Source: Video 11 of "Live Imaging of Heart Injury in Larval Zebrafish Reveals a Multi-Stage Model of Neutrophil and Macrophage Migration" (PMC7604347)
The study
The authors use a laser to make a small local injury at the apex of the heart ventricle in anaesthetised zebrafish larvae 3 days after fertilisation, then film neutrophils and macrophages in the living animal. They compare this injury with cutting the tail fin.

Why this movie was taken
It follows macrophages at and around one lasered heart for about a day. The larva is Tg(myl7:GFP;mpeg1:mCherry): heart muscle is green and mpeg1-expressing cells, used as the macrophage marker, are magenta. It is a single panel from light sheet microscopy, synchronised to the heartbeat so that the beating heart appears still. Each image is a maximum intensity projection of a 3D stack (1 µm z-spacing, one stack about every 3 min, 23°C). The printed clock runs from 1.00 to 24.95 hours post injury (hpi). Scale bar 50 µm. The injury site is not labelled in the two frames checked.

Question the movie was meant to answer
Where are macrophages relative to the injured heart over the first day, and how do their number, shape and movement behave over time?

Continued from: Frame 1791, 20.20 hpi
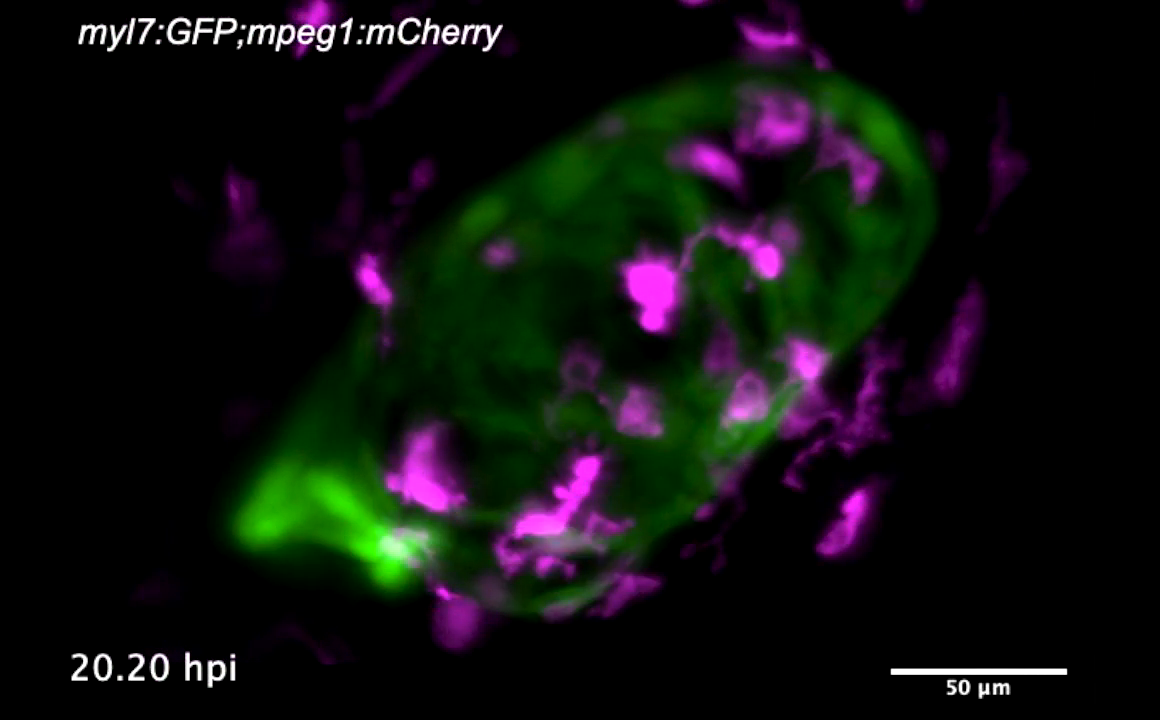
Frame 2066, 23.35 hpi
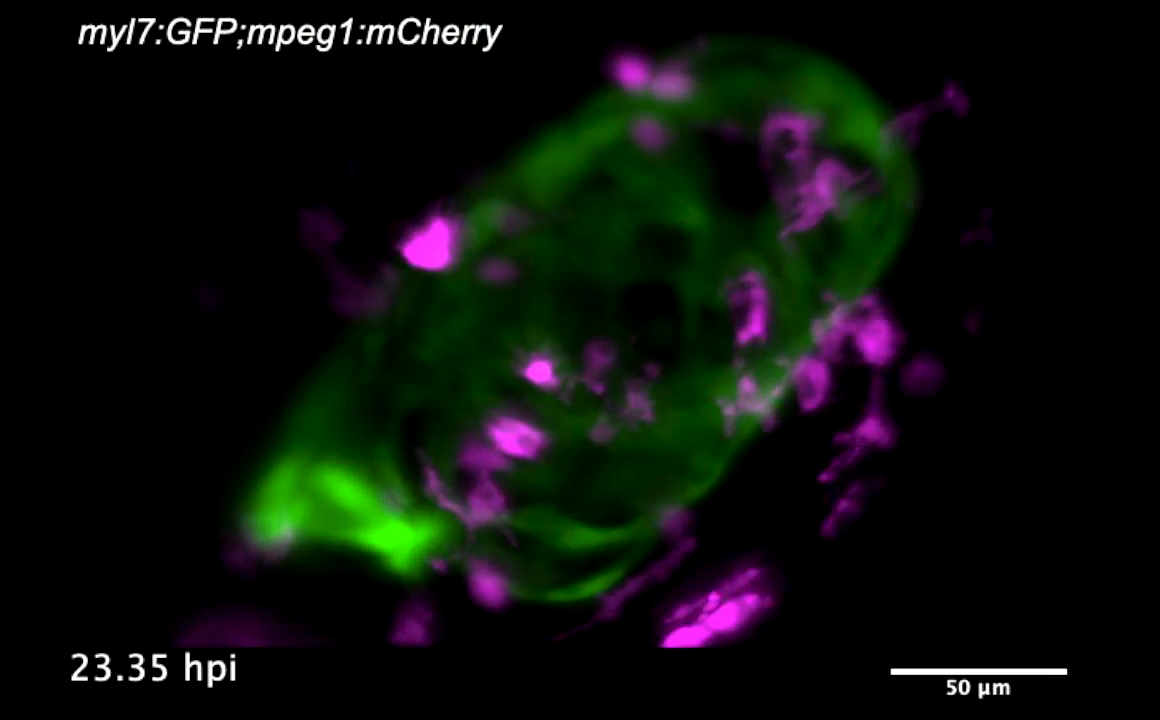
Macrophages continue to disperse, and their larger gatherings prove temporary. Near the muscle band, branched cells draw into a dense mass about 20-25 µm wide by 20.70 hpi. It becomes lobed by 21.25, with thin processes along the margin, and by 21.80 only fainter branched cells remain. Several cells probably met or overlapped and then crawled apart.

The bright mid-ventricle macrophage stays put until 21.60, separates from the small body at its edge at 21.65 and is gone by 21.70, leaving an oval about 7 µm wide, probably the body it had covered. The body was therefore not swallowed and carried off, nor is it clearly the large cell shrunken. It fades between 22.75 and 22.90 as rounded macrophages pass close by, which could be clearance or a change of depth. A second small body, with fine spikes, appears at 21.80 and hardly moves; it could be a dying cell, but nothing here reports death.

Another macrophage shows how dispersal works. It reaches the first small body at 22.40-22.50, elongates, then crosses the heart and leaves over the upper wall by 22.85, about 85 µm in 20 minutes, or 4 µm per minute. It is probably the compact cell back at that wall by 23.35. In the rounded end, cells alternate between strands, branches and rounded shapes, fitting crawling with probing.

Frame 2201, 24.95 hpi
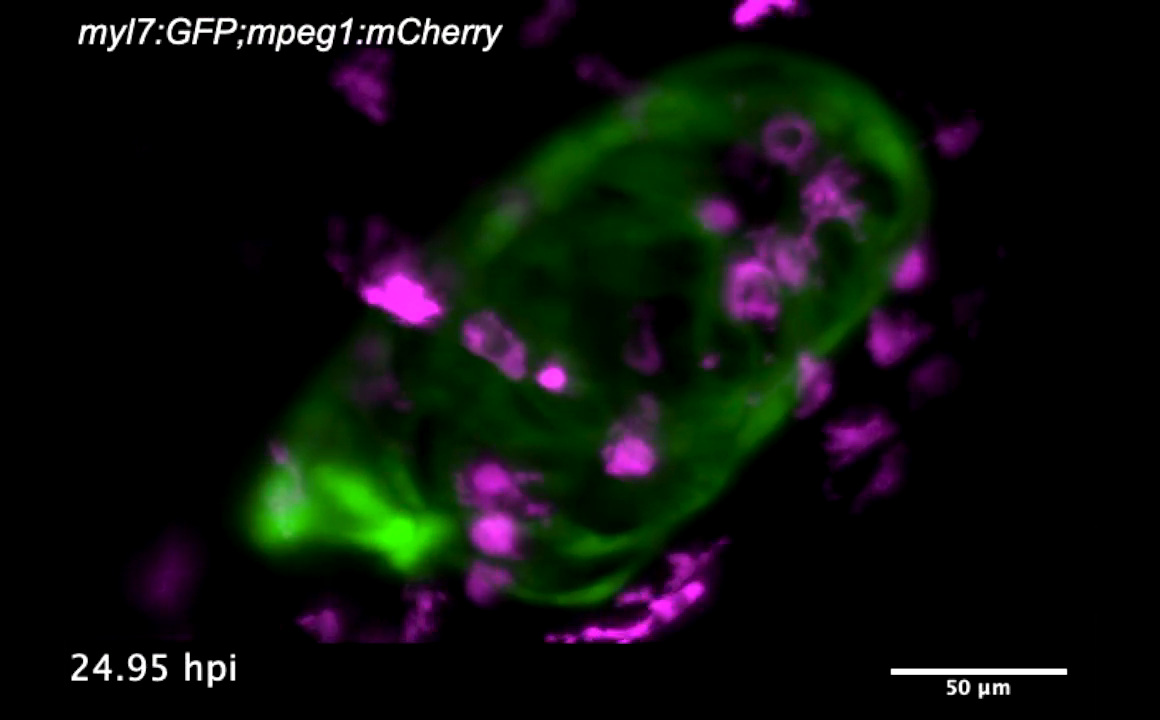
Macrophages on the heart briefly link up and separate again, so a day after injury they still patrol without forming a stable dense cluster. Cells stacked by the muscle band spread into a chain by 23.95 hpi, reach a vacuolated mid-ventricle cell by 24.15 and form a web of thin processes by 24.45, by contact or overlap. By 24.95 the web has drawn back into compact bodies.

At the upper wall, a bright macrophage leaves by 23.70. One of similar brightness, perhaps the same cell, returns between 24.45 and 24.60, covering about 30 µm at 3-4 µm per minute, so crawling has not slowed. A branched macrophage also stays over the site where the wound was marked.

The small bright body, about 8 µm wide, loses its spikes and has drifted only about 4 µm since 22 hpi while its neighbours remodel. This makes brief rounding less likely and leaves a dying cell possible. A hollow macrophage repeatedly reaches toward it from 24.45 and ends almost against it, though uptake is not seen. Ring-shaped cells in the rounded end suggest vacuoles, but no GFP-labelled muscle cargo is resolved. In this injury model macrophages draw in their arms and become spherical from about 24 hpi (PMC9616726), which fits the compact shapes here.

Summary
The larval ventricle is a thin, beating muscle wall, and laser killing of a small patch at its apex probably releases signals that guide macrophages to it. At 1.00 hpi roughly ten macrophages overlapped the heart. By 1.80 hpi they crowded the injured side, too fast for division, so crawling probably brought them. The gathering was centred about 50 µm from the marked wound, and its footprint peaked at 4.7-5.2 hpi with visible recruits crawling in from outside. It then loosened, and cells left, returned and regrouped. At the wound itself the timing differed: macrophages thinned by about 7.4-8 hpi, returned from about 9 hpi and were densest at about 11.8 hpi, then visited again around 15 hpi. A mass formed at the opposite margin from about 16.45 hpi, and from about 19 hpi macrophages spread out. Throughout, they alternated rounding, branching and crawling, mostly at 2-4 µm per minute. This fits patrol and possible debris handling, but uptake of heart muscle was not resolved here. Other imaging of this injury in the same transgenic combination did show macrophages internalising GFP-positive debris (PMC9616726).

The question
The movie answers this partly. Macrophages surround and overlap the heart from 1.00 hpi, cover most of the injured side by 4-5 hpi, crowd the wound at about 10-12 hpi and lie scattered at 24.95 hpi. Their footprint clearly rises early. Its later fall is less certain, because signal drops abruptly in the single step to 14.00 hpi, when imaging or heart position probably changed, and both labels look dimmer late on. Roughly a dozen bodies remain at the end, close to the mean of about 11 per ventricle reported at 24 hpi, which is above the uninjured level (PMC8601713). Other work puts the peak at 6 hpi with raised numbers to 48 hpi (PMC9616726), so scattering here need not mean resolution. Shapes cycle among branched, rod-like, rounded and ringed, and crawling persists in both directions. Projection hides depth, and one larva without a pre-injury view cannot show how much is wound-driven or separate residents from recruits.

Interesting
First, macrophages form hollows that open and close within minutes (2.05, 3.05, 12.20 hpi). These could be engulfment cups or vacuoles. I am confident they change, but unsure of their nature; membrane and lysosome reporters, with single optical sections, would distinguish them.

Second, macrophages gather mid-heart before the wound itself is most crowded, and later at the margin opposite the wound (16.45 hpi). Signals may spread through the heart, or cells may follow tissue routes: several enter or leave at the same places, the strongly GFP-labelled end, the upper wall and the opposite margin. The pattern is clear, but its cause is uncertain; tracking photoconverted macrophages in sham and injured hearts, with wound position varied, would test this.

Third, small bright mpeg1-positive bodies 6-9 µm wide sit almost still for an hour or more (from 14.25, 18.75 and 21.80 hpi) while macrophages come to them. One is covered by a large macrophage from 19.35 to 21.65 hpi and then apparently uncovered again. They may be dying macrophages or fragments awaiting clearance. My confidence is low; a live Annexin V or caspase reporter, with optical sections, would show death or uptake.

